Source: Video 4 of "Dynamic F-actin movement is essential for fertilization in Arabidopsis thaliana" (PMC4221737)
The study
The authors image the cytoskeleton in the female gametes (egg cell and central cell) of Arabidopsis ovules and use transgenes, mutants and inhibitors to test what actin, microtubules, myosin and the Rho-GTPase ROP8 do around fertilization.

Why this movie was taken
It is one of a set of movies comparing F-actin in mature central cells of different genotypes or drug treatments. This central cell expresses a constitutively active form of ROP8 (CA-ROP8) under the ROP8 promoter. Lifeact-Venus, driven by the central cell-specific FWA promoter, marks F-actin (white). For this assay, ovules were dissected 2 days after emasculation, without pollination, and imaged in medium by spinning disk confocal microscopy through several z-planes. Single greyscale panel; one frame every 30 s, clock (min:s) from 00:00 to 15:00. There is no scale bar, and no label marks the nucleus or the two ends of the cell.

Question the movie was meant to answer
How is F-actin arranged in a central cell expressing CA-ROP8, and does it move over time, where, in which direction and how much?

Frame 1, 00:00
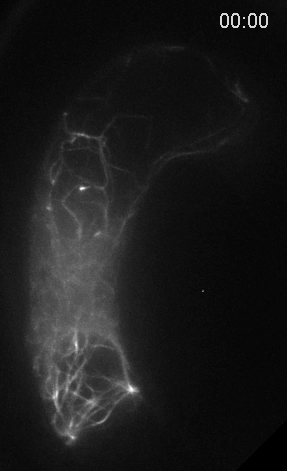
The central cell is the larger of the two female gametes. It fuses with one sperm to found the endosperm, while its neighbour, the egg, fuses with the other. Lifeact-Venus driven by the FWA promoter reports F-actin in this cell alone, so the egg and synergids are unlabelled. In other work, the mature central cell's actin forms a cortical mesh and cables that drift continually inward toward the nucleus, and such movement is thought to carry the sperm nucleus in after fusion. ROP GTPases cycle between active and inactive states to organise actin near the plasma membrane; CA-ROP8 locks one member on, testing whether constant activation changes the array or its movement.

Here the unfertilized cell's actin is strongly uneven along its length. At one end, thick cables interweave and converge on two bright foci at the cell edge. The middle holds a diffuse haze with faint mesh, perhaps fine or out-of-focus filaments plus unbound reporter. Toward the curved end, sparse branching strands give way to a thin rim around a dark interior, probably the large vacuole. That would make the cable-rich end micropylar, beside the egg apparatus, though nothing marks the poles or nucleus. One frame cannot show movement.

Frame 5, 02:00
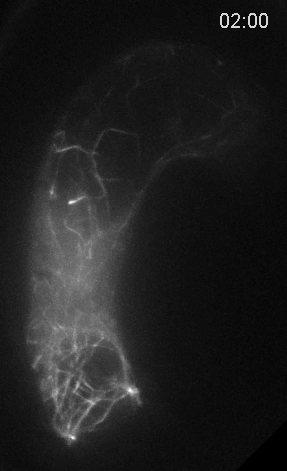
The CA-ROP8 central cell is moving its actin: the sparse network between the thin-rimmed end and the hazy middle is drifting as a connected whole toward that middle. The cross-strand, the arched strand beyond it and the short bright bundle below all advance in the same direction, fairly steadily, by about 3% of the cell's length in two minutes. The cell outline and the two bright foci hold still, so this is transport within the cell, not a shifting ovule.

The network also remodels as it travels. The bright bundle lengthens into a rod, and the strand curving away from it loses its visible link. Faint strands appear across the dark interior, either newly assembled or moved into focus.

At the other end, cables rearrange locally around a dark rounded space, but their main junctions barely move. In the study's wild-type fertilization movie, the sperm nuclei sit at the edge of a matching dark dome with bright corners. This is therefore very probably the micropylar end, and the space the unlabelled egg apparatus around which the central cell wraps. Filaments may be growing from the cortex or pulled by myosin; the images cannot separate these. Constant ROP8 activation has clearly not stopped movement here.

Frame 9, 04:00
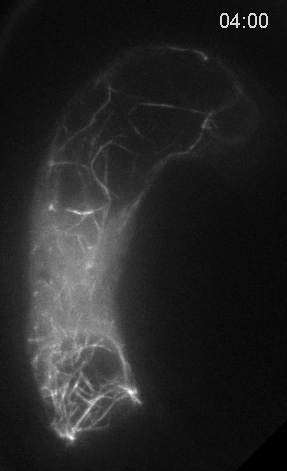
The central cell keeps drawing its actin network toward the hazy middle, and the flow now clearly includes the curved end. The cross-strand, arched strand and bright rod again advance about 3% of the cell's length, so this stretch has held its pace for four minutes. Farther out, a cable that emerges near the curved edge by 02:30 sweeps inward about twice as fast. Its far end stays tied to the concave side through a bright junction.

As older strands move in, long cables become visible behind them along the periphery, including one at the outer edge. This fits replenishment from the cortex, though movement into focus could contribute. The rod lengthens and bows inward, while some strands just ahead advance less, so spacing there tightens. Probably the flow slows on entering denser cytoplasm, perhaps near the nucleus.

The presumed micropylar cables only rearrange locally around the persistent dark space. With CA-ROP8, inward movement therefore continues, but unevenly; without a control here, altered speed cannot be judged.

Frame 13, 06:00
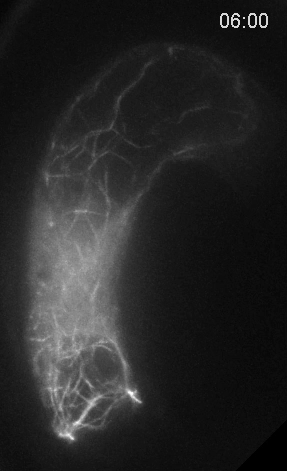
The central cell keeps drawing actin inward from its curved end, but neighbouring structures no longer move together. The cross-strand advances by about 3% of the cell's length, as before, while the bright rod stalls and dims to a thin bar. The gap between them closes by about a quarter and the strands behind crowd into a branched mesh. A bright spot at the convex edge, nearly level with the rod at first, keeps moving and ends beyond it. Entry into denser cytoplasm therefore cannot alone explain the slowing; the rod may lie at another depth or be tethered.

Farther out, the cable tied to the concave side loses its clear link by 05:30, and its junction appears to slide inward along that wall. A long cable then spans from the outer edge to the mesh, probably through reattachment or new bundling, which keeps the network linked to the cortex.

The cables at the presumed micropylar end still shift only locally between steady foci.

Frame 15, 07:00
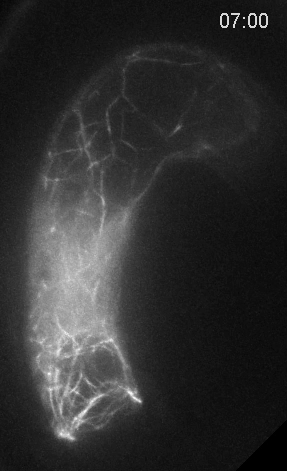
The CA-ROP8 central cell still moves actin inward, fastest at its curved end. The bright junction tying the long cable to the convex wall slides along that wall by several percent of the cell's length in this minute, while the cross-strand and the convex-edge spot each advance about 1%, only somewhat slower than before. By 07:00 two more strands run from this cable, one along the outer edge and one toward a brightened bundle near the concave side. The outer network thus stays connected while its links change, through sliding, new bundling or arrival in focus.

Ahead of it, the branched mesh becomes more longitudinal. One cable brightens and straightens where it enters the haze, perhaps because the filaments are aligned by tension or bundled as they pack together. The stalled bar fades in place, and a short filament deeper in the haze also stays put. Because the convex-edge spot at the same level still advances, the flow has not ended in this region; the still filaments are probably tethered or lie in another layer.

At the presumed micropylar end, cables sharpen and straighten around the dark space, but the foci hold.

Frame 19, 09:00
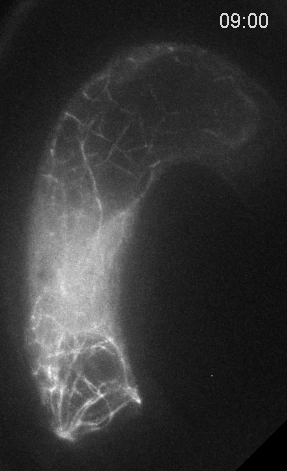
The CA-ROP8 central cell still draws actin inward from its curved end, but the moving network breaks into finer pieces and piles up behind a front that slows unevenly. The long outer cable has swept inward by 07:30 and loses its continuous outline by 08:00, when another cable lies along the convex rim. That one has mostly dispersed by 09:00, and short, branched strands crowd beside the older mesh. The bright concave-side bundle appears to travel about 8% of the cell's length, nearly all of it by 08:30, dimming on the way. Severing, unbundling or movement out of focus could explain this, and only faint fragments appear behind it.

Ahead, the convex-edge cross-strand stops, and the longitudinal cable keeps its inner end at the edge of the haze, probably because that cable and its cortical links resist the flow. The hold is local: the bright spot farther along the convex edge still advances about 1% of the cell's length as it fades.

At the presumed micropylar end, a diagonal strand joins the thick cable, while a second cable sharpens along the end face. Both foci hold, so this is local rebundling within an anchored frame rather than net inward flow.

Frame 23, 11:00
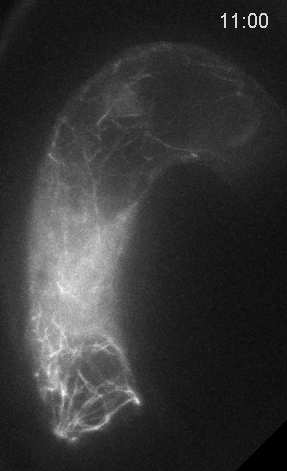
The central cell launches another round of inward transport from its curved end, now moving a soft patch of label as well as discrete strands. A bright spot on the convex cortex at 09:30 gives way by 10:00 to this patch, fringed with filaments, which shifts inward by roughly 2–3% of the cell's length by 11:00. It is probably a pocket of cytoplasm with fine actin and unbound reporter, carried with the network or rising into focus. On the concave side, a cable visible along the wall at 10:00 spans from a bright wall junction to the mesh by 11:00, again linking cortex to network.

Ahead, the convex-edge junctions advance only about 1%, as does the bright point where the hazy cytoplasm meets the concave wall, so inward movement is slow but not absent there. The longitudinal cable fades without its inner end advancing much, so it is probably unbundling or leaving focus. Within the haze, a short bundle brightens in place, which suggests local bundling.

At the presumed micropylar end, strands on the convex flank sharpen into a mesh, while both foci hold.

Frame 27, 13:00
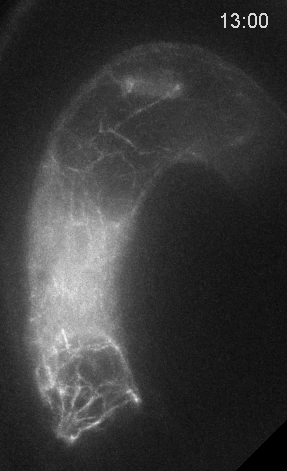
The CA-ROP8 central cell keeps drawing its mesh inward, though slowly, while the soft patch of label now goes its own way. From 11:30 the patch leaves the convex side and travels back over the dark interior toward the curved end, covering roughly 5–7% of the cell's length, nearly all of it by 12:30. By 13:00 it has become a bar with two bright ends. This weakens my suggestion that it was simply carried with the network. It is more likely mobile cytoplasm streaming along or across the vacuole, though a change of depth could exaggerate the path.

A strand still links it to the convex wall, and a straight cable joins its far end to the mesh, probably drawn taut or bundled as they separate. The mesh's thick bundle and the concave margin of the haze meanwhile each advance only about 1–2%, and the bundle's cable to the concave wall slackens as the bright wall junction fades. Strands behind the haze open into polygons, with short parallel filaments at its edge.

Beside the presumed micropylar dark space, a short rod appears by 11:30 and stays put; the foci hold.

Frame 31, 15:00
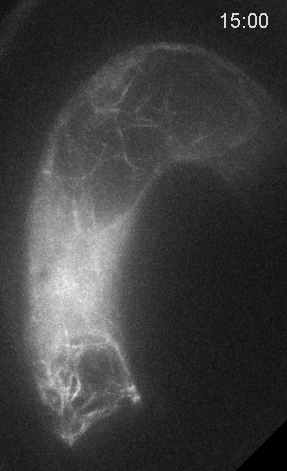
The CA-ROP8 central cell now disperses the wandering patch while the mesh ahead of it almost stops advancing. By 13:30 the patch has lost most of its taut cable to the mesh and projects a short filament over the dark interior; by 14:00 it has loosened into haze and fragments. Soft label then gathers at the convex cortex, about 5–8% of the cell's length inward from the bar, framed by strands at 15:00. Probably the same cytoplasm returned there, though label moving into focus could look similar.

The mesh's thick bundle swings toward the cell's long axis, reaches toward this region by 14:30, then breaks into segments. The curved strand and convex-wall junction nearest the haze advance only about 1–2%, so inward transport continues at a much reduced pace and most remodelling happens behind a nearly held front.

At the presumed micropylar end, cables clear from much of the dark space and gather as loops on the convex flank, and the rod dims. The foci keep their places but dim relative to the haze, so this anchored array reorganises and may be losing bundled actin; bleaching or a focus change could do the same. Constant ROP8 activation permits movement throughout, but its effect on speed needs a control.

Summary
The central cell keeps F-actin as a connected, remodelling network. Cables converge on two foci at the micropylar end, fine filaments and diffuse label fill the middle, and sparse strands cross the probable vacuole toward the curved end. From 00:00 to 06:00, strands on the curved-end side move toward the middle by about 3% of cell length every two minutes. Outer cables move faster and others become visible behind them, which fits cortical replenishment. From 04:00 the network loses its common pace: a bright rod stalls and fades, the cross-strand stops at about 07:00, cables lose and regain wall links, and branched strands crowd behind it. A soft patch of label moves inward by 11:00, turns back across the dark interior by 13:00, then disperses. Mesh near the haze still creeps inward to 15:00, at less than half the early pace. The micropylar cables rebundle throughout between the foci. Relative to the haze, mesh contrast halves and the foci fade to about a third, so bleaching or focus change may hide some movement.

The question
The movie answers this largely. F-actin in this CA-ROP8 cell forms cables and mesh, and they move. From 00:00 to 07:00 the cross-strand travels from the curved-end side toward the middle by roughly 9–10% of cell length; outer cables sometimes move twice as fast. The micropylar array shows only local rearrangement. Tracked the same way in the study's other movies, the mesh moves inward at about 1.1% of cell length per minute here in the first seven minutes and 0.8% in wild type, with no measurable flow in the dominant-negative ROP8 cell or under the myosin inhibitor NEM. In the second half the rates are about 0.4% here and 0.7% in wild type. Constant ROP8 activation therefore leaves inward movement in place, in line with a review reporting wild-type-like dynamics in CA-ROP8 and reduced movement in DN-ROP8 (PMC6491811). With one cell per condition and no scale bar, a modest change in speed, or the later slowing, cannot be assigned to CA-ROP8. The unmarked nucleus leaves the exact destination uncertain.

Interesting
1. The two foci keep their places from 00:00 to 15:00 while the cables between them reorganise. Similar bright corners appear in the wild-type, DN-ROP8 and NEM cells, so they do not depend on CA-ROP8 or on inward flow. They are probably cortical anchors where the central cell wraps the egg apparatus, because sperm nuclei sit at the matching dark dome in the wild-type fertilization movie. Their fading was not seen in the wild-type or DN-ROP8 movie and may be real or a focus change. Test: co-image egg and membrane markers in three dimensions, then laser-cut cables at the foci.

2. On the convex side the cross-strand stops at about 07:00 and strands crowd behind it, while a spot farther along the same edge and the concave margin of the haze move on. Local cortical tethers would explain this better than a general barrier. I am moderately sure of the local stop, less of its cause, because depth is unresolved. Test: fast volumetric tracking, local severing and myosin inhibition.

3. The soft patch reverses direction between 11:30 and 13:00 while the mesh creeps inward, suggesting that cytoplasmic streaming can separate from network flow. Confidence is low to moderate, since focus could mislead. Test: image Lifeact with free cytosolic and tonoplast markers in three dimensions, in CA-ROP8 and control cells.

